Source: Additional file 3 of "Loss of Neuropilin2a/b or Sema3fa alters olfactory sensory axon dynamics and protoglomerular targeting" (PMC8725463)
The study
Olfactory sensory neurons (OSNs) in the olfactory epithelium send axons to early targets in the olfactory bulb called protoglomeruli. Two classes, OMP and TRPC2, have separate targets. The authors test whether the guidance receptors nrp2a and nrp2b and the ligand sema3fa matter for this targeting, using mutants and live imaging.

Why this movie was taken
It shows one olfactory hemisphere of an nrp2a+/- fish, the heterozygous sibling used for comparison with nrp2a-/-. Green is TRPC2:Venus (TRPC2-class OSNs); magenta is OMP:RFP (OMP-class OSNs). The fish was anaesthetised in agarose at 28.5 °C and filmed by spinning-disk confocal. Single panel; each frame is a maximum projection of a z-stack with 1 µm steps. Frames are 10 min apart, from 32 hours post fertilization (0 min) to 680 min. Scale bar 20 µm. Fig. 1 of the paper has dorsal up and lateral left; this is probably the view here too, but the caption does not say.

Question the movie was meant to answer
How do TRPC2-class axons behave over time in the olfactory bulb, and which regions do they occupy relative to OMP-class axons?

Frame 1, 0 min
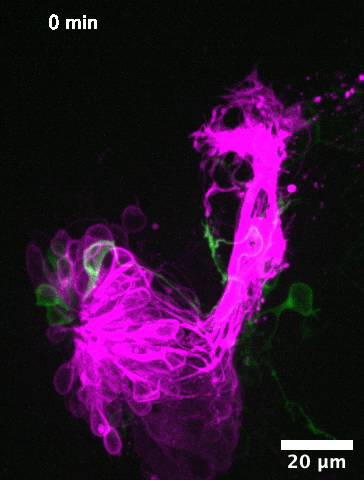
Olfactory sensory neurons sit in the epithelium, each sending a dendrite to the surface and an axon to the olfactory bulb, where axons of a class gather in protoglomeruli, the precursors of glomeruli. Here OMP:RFP somata form a rosette whose dendrites converge, probably on the nasal opening, while their axons leave basally, bundle and turn along the bulb.

From other work, OMP-class axons at 3 days occupy central, dorsal, one lateral and, less strongly, medial protoglomeruli, while TRPC2-class axons take a complementary, non-overlapping set (PMC5637265). Neuropilins such as Nrp2a bind class 3 semaphorins and typically signal through plexins, often steering growth cones by repulsion. This heterozygote keeps one nrp2a copy, so it shows how TRPC2 axons explore while the fish can still make the receptor; nothing here reports which axons carry it.

At 32 hpf the OMP pathway is already established: a thick bundle ends in a dense, spread terminal field, with fine protrusions suggesting continued growth. The TRPC2 class is sparse, with a few Venus-positive somata at the outer edge of the rosette. One thin TRPC2 axon curves through the OMP bundle, then leaves to the presumed lateral side, ending in a branched, filopodia-rich arbor. Finer Venus-positive processes emerge on the opposite side, and a much dimmer one leaves the bundle farther along, ending beside the OMP terminal field. A Venus-positive cell outside the epithelium, near the bundle, is of uncertain identity.

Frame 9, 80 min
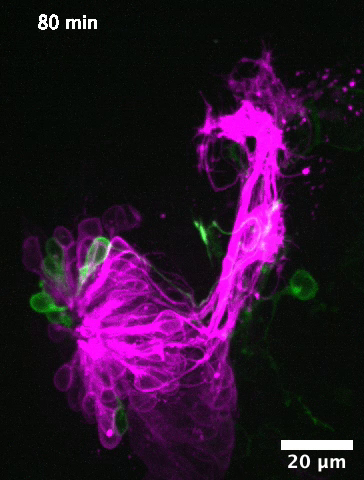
The leading TRPC2 axon is searching its lateral territory, extending and withdrawing branches without advancing overall. Its arbor contracts into a compact tip by 30 min, sends a process about 10 µm toward the OMP terminal field by 40-50 min, then pulls it back by 70 min. The thick branch running back to the bundle also withdraws from 40 min, leaving short, filopodia-bearing tips and at most a faint strand to the bundle at 80 min. The shaft keeps its curved path through the OMP bundle, so remodelling is mostly distal. Actin-driven protrusion, with withdrawal of poorly stabilised branches, probably underlies this. Whether Nrp2a signalling drives the retraction cannot be read from this fish alone.

On the opposite side, Venus-positive processes also extend and retract, most clearly around 50 min. OMP axons remodel too: a lateral strand that nearly reached the TRPC2 arbor is replaced by a shorter loop, while the main terminal field persists.

A Venus-positive soma becomes clear low in the rosette, suggesting another OSN is accumulating the TRPC2 reporter.

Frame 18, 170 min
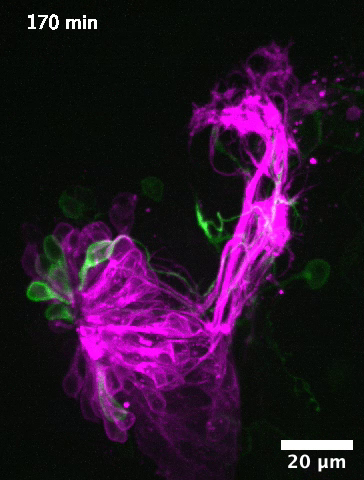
The TRPC2 class is now exploring more than one route. Besides the lateral arbor, a Venus-positive process inside the OMP bundle advances about 13 µm toward the OMP terminal field by 110 min, falls back about 5 µm by 130 min, then recovers. By 160-170 min a fainter Venus-positive process beside it reaches several micrometres farther. From the brighter strand a branched side process emerges opposite the lateral arbor at 140 min. It has largely withdrawn by 160 min, when another sprouts closer to the epithelium and lengthens by 170 min. OMP axons probably provide an adhesive track, while short-lived branches sample the tissue beyond it.

The lateral arbor keeps its territory. It again sends a thin process toward the OMP terminal field at 140 min and loses it by 160 min, while the lower branch again links it clearly to the bundle; this could be a second axon arriving. Repeated failure to hold that route fits poor stabilisation or repulsion, but does not separate them.

In the epithelium, the low Venus-positive neuron now shows a dendrite reaching toward the rosette centre, consistent with maturation. Two faint Venus-positive cells appear beyond the rosette edge, their identity uncertain.

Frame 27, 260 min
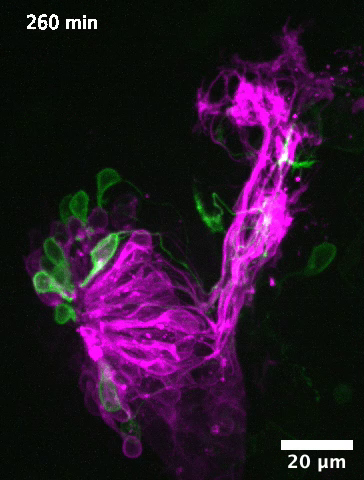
A thick TRPC2 axon front is now advancing inside the OMP bundle along the route the fainter process had probed. Its bright part gains roughly 10 µm by about 190-200 min and only a few micrometres more by 230 min, then forms a thick, bright growth cone just short of the dense OMP terminal field. At 260 min it has a bright process about 8 µm long leaving the bundle opposite the lateral arbor. Pausing and branching here suggest a choice point, but the cue is unknown.

The lateral arbor stays put, joined to the bundle by its bent branch. The lower link has faded, weakening the case for a second axon. A faint Venus-positive process with a swollen tip persists beside the OMP loop below the terminal field, so one dim TRPC2 axon already holds a distal lateral position.

The faint cells beyond the rosette brighten. One moves about 14 µm along the rosette's edge toward the other, trailing a thin process bulbward, so it is probably a TRPC2 neuron joining the epithelium. Microvillous neurons are reported to enter the epithelium at this age while extending axons to the bulb (PMC3601810).

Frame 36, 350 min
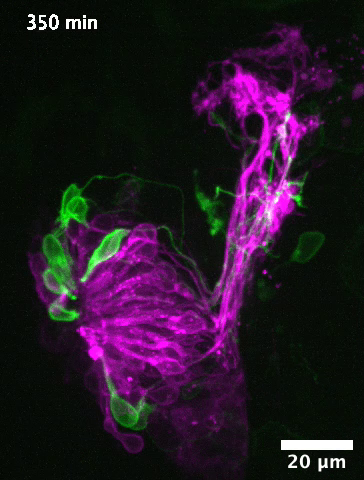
The more medial TRPC2 front (assuming lateral left) is sampling the OMP pathway more than advancing. Its tip gains only about 4 µm, holding at the edge of the OMP terminal field, while a straight Venus-positive strand appears beside it by 280 min. Behind it, in the part of the bundle nearer the epithelium, Venus signal rises by about two thirds, so TRPC2 processes are already gathering there. The side branch opposite the lateral arbor forks and lengthens by 290 min. Its exit from the bundle slides about 7 µm toward the epithelium from frame to frame, ending as a branched tip, so its exit point is not yet fixed. This looks like sliding rather than replacement.

The lateral arbor sends out a long process by 340 min, then partly withdraws it. The bent branch now ends short of the arbor, while the lower link to the bundle begins to reappear.

In the epithelium, the migrating Venus-positive cell moves about 12 µm to the rosette edge, and its trailing process becomes a long axon curving from these outer somata toward the bundle base. This strengthens the case for a TRPC2 neuron settling its soma with its axon already extended; axons stretched out by a moving soma are described for earlier olfactory neurons (PMC5561127). Near the low neuron, a neighbour gains Venus signal.

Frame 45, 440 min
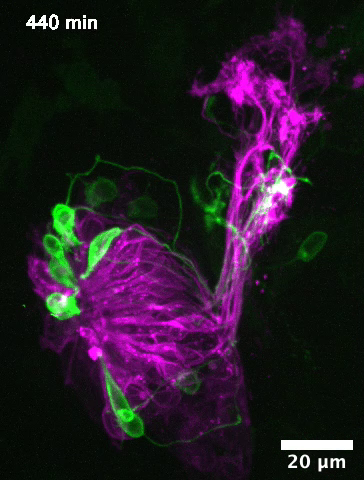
The bright TRPC2 axons give up their farthest position and consolidate in a nearer part of the OMP pathway. Their leading process, at the edge of the OMP terminal field until about 380 min, shortens by roughly 10 µm, mostly by 410 min. Venus signal meanwhile keeps condensing into a bright, branched patch among OMP axons, rising about 1.5-fold from 350 to 430 min, possibly the start of a protoglomerulus. Local stabilisation with pruning beyond it would fit; bundling, rising reporter or overlap in depth could also brighten it. The distal route is not empty: a faint Venus-positive process extends about 16 µm beyond the bright tip by 430 min and is shortening by 440 min.

One medial branch reaches about 12 µm out at 380 min, then withdraws toward the patch. Another sprouts nearer the front by 370 min, bends and is still out at 440 min.

The lateral arbor keeps its territory. Its lower link to the bundle is firm by 370 min and thickens, while the bent branch curls into a hook, so the link is probably its main connection.

In the epithelium, a long looping axon appears from the low neuron pair by 390 min, turning sharply toward the bundle base by 440 min, through growth or Venus filling. Three other somata gain faint signal, so reporter onset is continuing.

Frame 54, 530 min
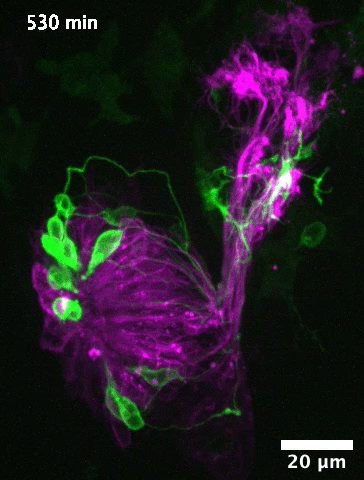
The central TRPC2 axons use their patch among the OMP axons as a base for long exploratory trips. By 470 min a thin Venus-positive process has run roughly 15 µm beyond its 460 min reach, along OMP axons and past the nearer OMP terminal cluster, on much the same course as the faint process before it. Its swollen tip holds to 490 min, then withdraws about 17 µm by 530 min while the patch persists. Weak adhesion, lack of a target signal or repulsion could each explain the withdrawal.

The newer medial branch instead persists, bends and ends in a forked growth cone. Laterally, the arbor and its lower link brighten, and the hook now meets the arbor, with a thin strand crossing the bundle toward the patch. One axon may serve both territories, but projection overlap could mimic this. The dim process beside the OMP terminal field also stays in place.

In the epithelium, a low Venus-positive cell brightens, elongates and shifts toward the rosette centre with processes at both ends, while a faint outer cell moves about 13 µm to the rosette edge, suggesting that TRPC2 neurons are still being added.

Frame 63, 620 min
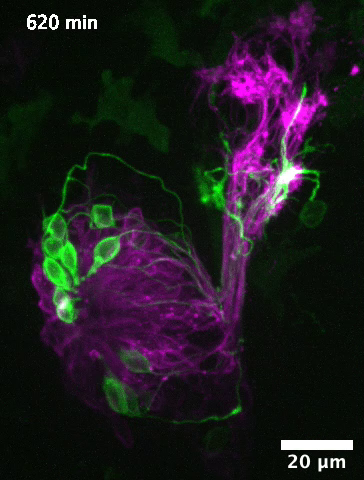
The central TRPC2 axons try the distal OMP pathway again, while their patch remains a stable base. A new Venus-positive process is out by 540 min, reaches about 17 µm beyond the patch by 560 min, retracts by about half by 580 min, then regrows about 18 µm in 30 min. At 610 min it has passed the nearer OMP cluster, almost as deep as the 490 min excursion, and by 620 min it is already shortening by about 4 µm. Retraction followed by quick re-entry argues against a fixed barrier; growth cones are probably balancing adhesion to OMP axons against weak stabilisation or repulsion.

The medial branch, now clearly continuous with the patch, arches back toward the epithelium and holds that course, so medial excursions can last for hours in this heterozygote. Laterally, the arbor stays put and sends a process bulbward, short at 590 min and longer by 620 min. The strand crossing to the patch persists, favouring a real link.

In the epithelium, another faint cell, on the rosette's bulbward flank, brightens and moves about 8 µm toward the outer somata, while the low bipolar cell moves about 7 µm toward the rosette centre, trailing a bulbward process. Both are probably TRPC2 neurons settling into place.

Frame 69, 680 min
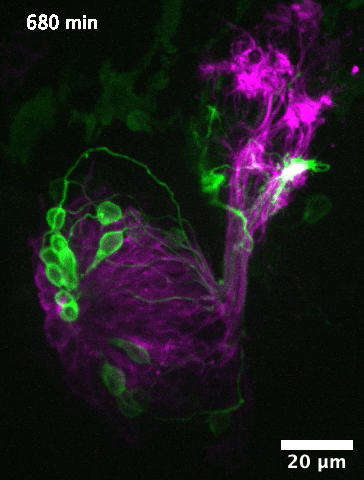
The central TRPC2 axons again abandon the distal OMP territory but keep their patch. The long process shortens quickly to 630 min, recedes more slowly along the nearer OMP cluster through 660 min, then loses most of its remaining length by 670 min and is gone by 680 min. Such stepwise withdrawal suggests the contact with OMP axons was not stabilised, though repulsion would look similar.

The medial branch, held for several hours, also collapses, from a long arch at 630 min to a stub by 650 min that merges into a thick medial lobe of the patch. A filopodium about 16 µm long on that side is gone within one frame.

Laterally, a Venus-positive growth cone advances about 10 µm bulbward along the OMP field's flank by 650 min and holds there, branched, close to the dim process that has long sat beside that field, while the arbor and lower link persist. By the end, TRPC2 axons hold a lateral territory and a central patch with a medial lobe. The study's wild-type bulb at 72 hpf also has lateral and lower medial TRPC2 territories; Nrp2a's role needs the mutant comparison.

In the epithelium, the low TRPC2 soma shifts about 4 µm inward, and the bipolar cell narrows.

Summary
Olfactory sensory neurons extend dendrites to the epithelial surface and axons to the bulb, where a class's axons gather in protoglomeruli. At 0 min, OMP axons already form a thick bundle and terminal field, while sparse TRPC2 axons have one clear arbor, probably lateral, and a dim process beside the OMP field. Over 680 min, TRPC2 axons explore by repeated extension and withdrawal. Inside the OMP bundle, a front advances mostly by 200 min to just short of the OMP terminal field, stays near its edge until about 380 min, then shortens. From about 300 to 430 min, TRPC2 signal condenses into a central patch that persists. From there, processes enter distal OMP territory faintly at 430 min, then at 470-490 and 610 min; each withdraws, the last by 680 min. One medial branch lasts from about 370 to 630 min before collapsing. The lateral arbor remodels but stays, and late on sends a growth cone bulbward. Selective stabilisation probably retains favoured branches. Meanwhile more somata gain Venus, and some cells move into the epithelium, so the TRPC2 population appears to grow.

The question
This movie answers it partly. TRPC2 axons sample several regions and mainly retain two: a lateral territory with little OMP signal, present from 0 to 680 min, and a central patch overlapping OMP axons in projection, bright by 430 min and present at 680 min. A dim process also stays on the lateral side of the OMP terminal field throughout. The more central part of the distal, presumably dorsal, OMP region is entered (430, 490, 610 min) but not held. Medial branches can last for hours but are mostly withdrawn by 650 min. In the companion nrp2a-/- movie, a medial process is out from 210 min and a second by 470 min, and both remain at 680 min, which fits a role for Nrp2a in limiting them, but this is one fish of each genotype. Orientation is presumed, and overlap in projection does not prove contact.

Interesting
1. Outer Venus-positive cells move along and onto the rosette (170-310 min, another by 530 min), one trailing a bulbward process that becomes the long axon looping around the epithelium. TRPC2 neurons may settle after sending axons. Microvillous neurons are reported to enter the epithelium from neural crest while extending axons (PMC3601810). Movement is clear; cell identity is only probable. Photoconverting single cells and tracking their dendrites and axons would test this.

2. The broad OMP terminal field at 0 min resolves into separate dense clusters by 480-680 min. This may be protoglomerular refinement, possibly by pruning. I am only moderately sure: OMP:RFP is saturated at the start and dims, which hides early structure, although clusters keep separating after saturation has fallen by 350 min. Sparse OMP labelling with bulb landmarks, analysed in 3D, would test it.

3. A strand appears to link the lateral arbor and central patch (530-620 min), so one TRPC2 axon may explore both targets before choosing. Confidence is low because projection can join separate axons. Single-axon labelling, followed through the z-stacks, would test it; ablating one branch could show whether the other is stabilised.

